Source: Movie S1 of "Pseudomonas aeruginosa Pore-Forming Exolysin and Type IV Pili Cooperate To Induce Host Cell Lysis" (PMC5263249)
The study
The authors examine how ExlA, made by clinical P. aeruginosa strains that lack the type III secretion system, is exported and how it acts on host cells, using bacterial mutants, purified proteins and cultured human cells.

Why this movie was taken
To follow the morphology of infected cells in 3D over time. Human A549 epithelial cells expressing EGFP (green, cell interior) had their plasma membranes labelled with WGA-Alexa 647 (shown red) before infection at 10 bacteria per cell. Left: cells infected with IHMAΔexlA, a mutant lacking exlA. Right: cells infected with the parental clinical isolate IHMA. Bacteria are not labelled. Confocal spinning-disk 3D reconstructions from about 150 z-planes, seen here from the side; one image every 20 min. The printed clock (apparently h:min) runs from 00:40 to 05:00 over 14 frames; the caption instead says 4 h and 19 time points. Scale bar probably 10 µm (given for the matching figure, not for the movie).

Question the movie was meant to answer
Do cell shape, EGFP signal and membrane label change during infection, when, and does this depend on exlA?

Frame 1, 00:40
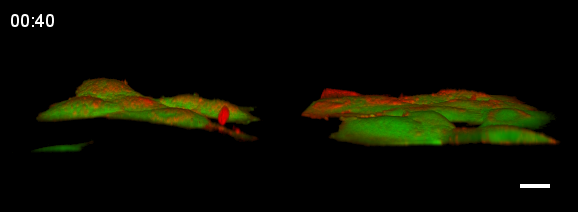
Both groups of A549 lung epithelial cells are still intact and adherent 40 minutes into the clock, spread as low, overlapping mounds with tapering edges. A cell holds this flattened shape by anchoring itself to the substrate and neighbours through adhesions, with its actin cytoskeleton under tension and its ion pumps keeping its volume steady. EGFP, a soluble protein of about 27 kDa, fills the cell bodies in both conditions, so no gross leakage of cytosol is apparent. Smaller pores could already pass ions without releasing it. One flat, WGA-rich sheet at the rear of the parental group has no evident EGFP and is probably a cell that does not express it, so its cytosol cannot be followed.

WGA binds sialic acid and N-acetylglucosamine on surface glycoproteins. Here it marks the upper surfaces in patches, probably reflecting uneven glycans, membrane folds and some endocytosis, since the label was applied before infection. One compact, WGA-rich body without evident EGFP beside the ΔexlA-infected cells may be debris or a dead cell, so it is not evidence of infection damage.

The unseen bacteria differ in exlA. In other work, ExlA is exported with its partner ExlB and permeabilizes host membranes. The comparison tests whether cells facing the parental strain lose shape, EGFP or membrane organization when those facing the mutant do not. The groups already differ in crowding and thickness, so each is best judged against its own start.

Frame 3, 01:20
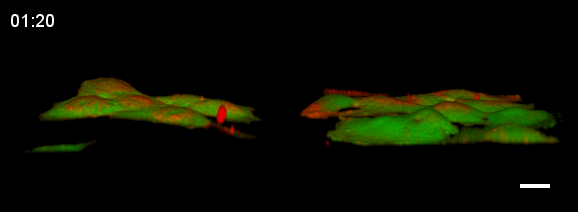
The cells facing the parental strain are starting to round up, while those facing ΔexlA keep their shape and contacts. The first signs are local: a cell at the edge of the group bulges and a gap opens beside it, and another behind the large foreground cell rises into a low dome. Most neighbours still touch, so doming begins before the group pulls apart. EGFP still fills the cells, so they change shape before any gross loss of cytosol.

This order fits weakening adhesion with actomyosin still pulling inward, or early swelling. In other work with A549 cells and a strain of this lineage, ExlA pores let calcium in, which activates the protease ADAM10 to cleave E-cadherin, and cells then retract (PMC5584975). That probably contributes here, but neither calcium nor cadherin is imaged. Ordinary cell movement could explain a single gap, less easily several cells rising at once. Ragged edges were already present at 00:40 and do not by themselves show retraction.

WGA also becomes sparser relative to EGFP on the parental side, by about a fifth since 00:40 against a few percent on the ΔexlA-infected cells. Membrane uptake or shedding may contribute, though the changing surface angle may alter how it shows.

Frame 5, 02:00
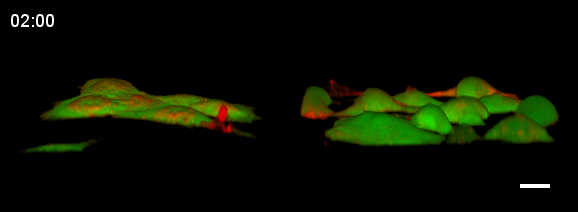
The cells facing the parental strain are now rounding up one by one, losing their grip on substrate and neighbours while still holding their cytosol. The outermost cell shows the sequence: low and ragged-edged at 01:20, peaked with a tapering skirt at 01:40, then a nearly hemispherical dome at 02:00. Its centre rises while its margin is still attached, as expected if cortical actomyosin pulls against failing adhesions. What looked like a shoulder of the large foreground cell rounds into a separate dome by 01:40, and the gaps inside the group roughly double from 01:20 to 02:00.

Other cells lag, and the large foreground cell remains broadly spread, perhaps because bacteria reached it later. Better membrane repair is less likely, because in other work ExlA pores are not removed by the host cell (PMC9260685).

Several domes have also become smoother. Membrane folds may be flattening as ions and water enter through pores, but height alone cannot separate swelling from contraction. Retained EGFP argues against gross rupture, not against small pores. WGA-rich strips persist beside the shrinking cells, probably thin, still-anchored membrane.

The ΔexlA-infected cells barely change, so widespread rounding in this movie goes with exlA.

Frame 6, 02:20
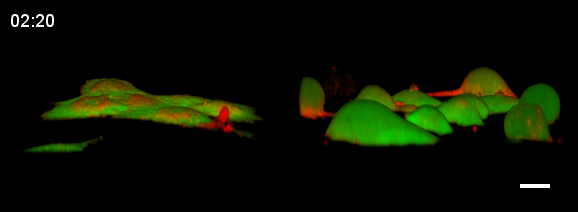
The rounding has now reached the cells that lagged, and one cell facing the parental strain may already be lost. The large foreground cell, still broadly spread at 02:00, bulges into a tall dome although the base we see narrows only slightly. Its margin may have pulled in along the unseen depth, or water may be entering as ions cross ExlA pores; profile alone cannot tell. Its strong EGFP shows that its cytosol is still held.

Its neighbour at the outer edge lets go more abruptly: one tapering side retracts into a steep wall, while the other keeps a WGA-rich foot, probably the last anchored membrane. Adhesion therefore seems to fail unevenly around a cell.

The small, dim cell between these two is no longer visible, with only a WGA-positive speck near its former place. It could have lysed or detached; no release of EGFP was captured. At the rear, the sheet that never showed EGFP also rises into a tall dome with sparse WGA. Rounding therefore does not require EGFP expression, but this cell cannot tell us when it leaks.

The ΔexlA-infected cells stay flat, so time and imaging alone do not explain the collapse.

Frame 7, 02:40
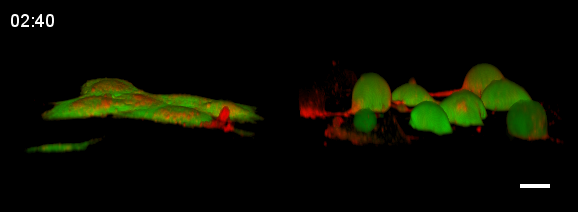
Cells facing the parental strain now cross from rounding to lysis: three of about ten EGFP-filled cells lose their cytosol between 02:20 and 02:40. The large foreground cell, tall and full of EGFP at 02:20, has lost nearly all of it, leaving a patchy WGA-positive remnant where it stood. That remnant argues for rupture in place rather than detachment. The dome at the near-vertical edge of the group likewise leaves WGA-rich material without evident EGFP. The smooth near-sphere at the opposite, outermost edge disappears too, but leaves only scattered WGA-positive specks, so it may have detached or kept little label.

Each loss fits within 20 minutes, while surviving neighbours keep their EGFP, suggesting abrupt, cell-by-cell failure. In other work too, a calcium dye leaves ExlA-exposed cells suddenly as the membrane ruptures (PMC5584975). ExlA pores of about 1.6 nm (PMC9260685) are narrower than EGFP, so water influx and secondary tearing probably release it. The small, dim EGFP sphere in the foreground remnant, about 8 µm wide if the bar is 10 µm, could be a resealed bleb, the nucleus or a previously hidden cell.

The cell behind rounds further, still tethered by WGA-rich strands. ΔexlA-infected cells remain flat and EGFP-filled, so lysis too goes with exlA here.

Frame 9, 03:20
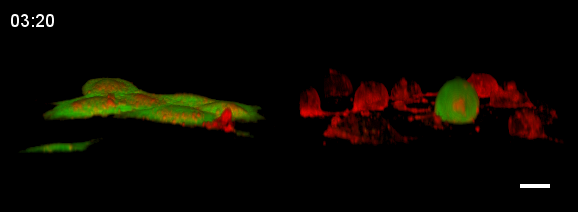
Lysis now sweeps through the cells facing the parental strain. Of seven large EGFP-filled cells at 02:40, four keep their cytosol at 03:00 and only one at 03:20. Rounding precedes rupture: the cell beside the tall dome goes from low mound to near-sphere at 03:00, then to a WGA-positive shell. The last cell has grown taller at similar width, which suggests swelling, though its depth is unseen.

Most lysed cells leave dome-shaped, WGA-positive ghosts joined by strands, so EGFP escapes while membrane and probably cortex stay anchored. Their tops drop by about 2–3 µm on rupture, if the bar is 10 µm, while their bases keep most of their width, as if internal pressure had held them up. Freed WGA might also bind nuclear-pore glycoproteins, so some ghosts may include nuclei. The nearest rounded cell leaves only WGA-positive fragments in view, partly hidden by the last intact dome, so its fate is not yet clear.

A dim EGFP sphere about 6 µm across lingers beside one ruptured cell at 03:00 and is gone by 03:20. The sphere seen at 02:40 also vanishes, so a nucleus or bleb losing its last EGFP now seems likelier than a hidden cell. ΔexlA-infected cells remain flat and EGFP-filled.

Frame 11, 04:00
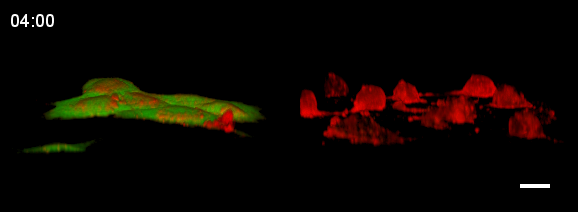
The last intact cell facing the parental strain has now ruptured, so none of the visible cells there still holds its cytosol. This tall dome loses its EGFP by 03:40, again within one 20-minute interval, and drops by about 4 µm, if the bar is 10 µm, to a lower, ragged WGA-positive remnant. Earlier ghosts sank in the same way. That repeated loss of height fits cells held up by internal pressure, supporting swelling before rupture, though retraction cannot be excluded. With the dome gone, a patchy WGA-positive remnant is seen where its nearest neighbour had stood, so that cell too probably ruptured in place. A small, faintly EGFP-positive body beside it at 03:40 loses that signal by 04:00, perhaps a leaky bleb or nucleus.

After lysis, the ghosts change slowly. They stay anchored and linked by WGA-rich strands, while several narrow slightly and their patchy WGA becomes denser and more even. WGA on the ΔexlA-infected cells does not rise with it. The membrane and cortex may be settling, or WGA may be binding newly exposed internal glycoproteins, including those of nuclear pores.

The ΔexlA-infected cells remain flat and EGFP-filled, so the difference from the parental infection is now all-or-none for EGFP retention.

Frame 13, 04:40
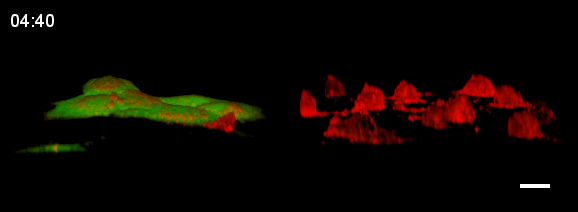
The lysed cells facing the parental strain are now passive remains that settle slowly, with nothing to suggest recovery. Their bases stay in place, joined by WGA-rich strands, and most tops hardly sink further. Several narrow slightly at the shoulders, so points already present at their tops stand out more, as if a slack shell were sagging around whatever it still holds. Without a sealed membrane, a cell cannot keep ion gradients or rebuild internal pressure, and none regains EGFP.

If the bar is 10 µm, the more compact ghosts are roughly 10–12 µm wide near their bases, a size that could include a nucleus. They first appeared almost as wide as the rounded cells they replaced, however, and keep flat, anchored bases. Collapsed membrane and cortex therefore probably make up the outer shell, with WGA perhaps also reaching a nucleus inside; a DNA stain would settle it.

The ΔexlA-infected cells stay full of EGFP while remodelling gently: a cell at the back bulges slightly and borders shift, probably normal motility and volume adjustment. Their surface WGA is fainter than at the start and more granular, probably from endocytosis and some fading, so slow loss of surface label does not need exlA. The WGA-rich body beside them slumps without visible harm to its neighbours, consistent with debris.

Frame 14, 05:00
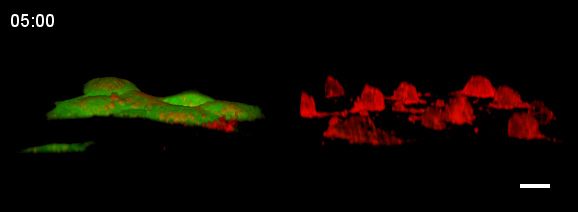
The living ΔexlA-infected cells are still changing shape, while the ghosts left by the parental strain only narrow slowly. One rear cell draws in its flank, going from a broad, low mound to a narrower, slightly taller dome with a sharper border and stronger EGFP. Actomyosin contraction probably gathers its cytosol into a thicker body, through normal motility or early mitotic rounding. Late damage from other secreted factors, such as proteases, is also possible, and with the movie ending here, its fate is unknown. It keeps its EGFP and its neighbours stay spread, so this is not the group-wide rounding seen by 02:00 under the parental strain. The WGA-rich body nearby loses its upper part and frays, as debris would.

The ghosts keep their places and strands, and none regains EGFP. One rear ghost thins at the shoulder and its WGA-rich foot frays, as an unsupported shell would, but the total WGA of the group has levelled off. In this movie, collective rounding and lysis therefore depend on exlA, although a delayed, weaker exlA-independent effect cannot be excluded.

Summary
Epithelial cells stay flat by anchoring a tensed actin cortex to substrate and neighbours, and keep their volume by pumping ions across a sealed membrane. Under the parental strain, both fail in sequence. Cells were spread at 00:40, a few began doming by 01:20, gaps opened from 01:40, and most were domes by 02:00–02:20, still full of EGFP. This probably reflects contraction against failing adhesions, with some swelling. In other work, ExlA forms membrane pores, and the resulting calcium entry activates ADAM10, which cleaves cadherins (PMC5584975); neither step is imaged here.

Gross lysis followed. Of about ten EGFP-filled cells at 02:20, seven remained at 02:40, four at 03:00, one at 03:20 and none by 03:40. Each lost nearly all its EGFP within about one 20-minute interval, probably because water influx tore membranes already made leaky by smaller pores. Most left anchored WGA-positive remnants that settled until 05:00; the outermost left only specks. One rear cell without EGFP also rounded into a dome. Cells facing ΔexlA stayed spread and EGFP-filled throughout, although one rear cell became more domed at the end.

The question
Yes: shape, EGFP and membrane label all change, and in this movie the collective change goes with exlA. Under the parental strain, rounding is evident at 02:00, mixed intact and lysed cells at 02:40, and complete EGFP loss by 03:40; WGA goes from surface patches to strands and compact ghosts. The ΔexlA frames at the same times show flat, EGFP-filled cells, arguing against imaging or time as the cause. Their surface WGA does fade by about a quarter by 05:00 and turns granular, so slow loss of surface label alone is not specific to exlA. The answer is clear for timing and for this comparison, but partial for mechanism: pores, calcium and bacteria are unseen, and there is one field per strain, with no complemented mutant. A delayed exlA-independent effect remains possible.

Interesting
1. Rounding spreads through the group, but lysis is staggered over roughly an hour or more. Cells may differ in bacterial contact or toxin dose. Differences in repair are less likely, since in other work ExlA pores are not removed and all cells with calcium influx die (PMC9260685). The stagger is clear; its cause is unknown. Labelled bacteria with a calcium sensor, or uniform purified toxin, could separate these.

2. WGA becomes denser and more even in remnants after lysis, while it fades on the ΔexlA-infected cells, so scaling shared by both groups is not the reason. Residual or freed lectin may reach internal glycoproteins, including those of nuclear pores, or the membrane may collapse into a denser shell. Ghosts first appear almost as wide as the rounded cells, which favours a membrane and cortex shell, perhaps with a nucleus inside. Confidence is low to moderate; separate display settings and EGFP hiding some label could contribute. A DNA dye and a separate membrane marker would test it.

3. Several cells grow tall before rupture, and at least five leave remnants about 2–4 µm lower, if the bar is 10 µm, that then hardly sink. Pressure from swelling may hold cells up and drive rupture, but contraction also raises domes, so confidence is moderate. Measure cell volume from the z-stacks, then add osmotic protectants or inhibit myosin: protectants should delay lysis, while myosin inhibition should mainly reduce rounding.

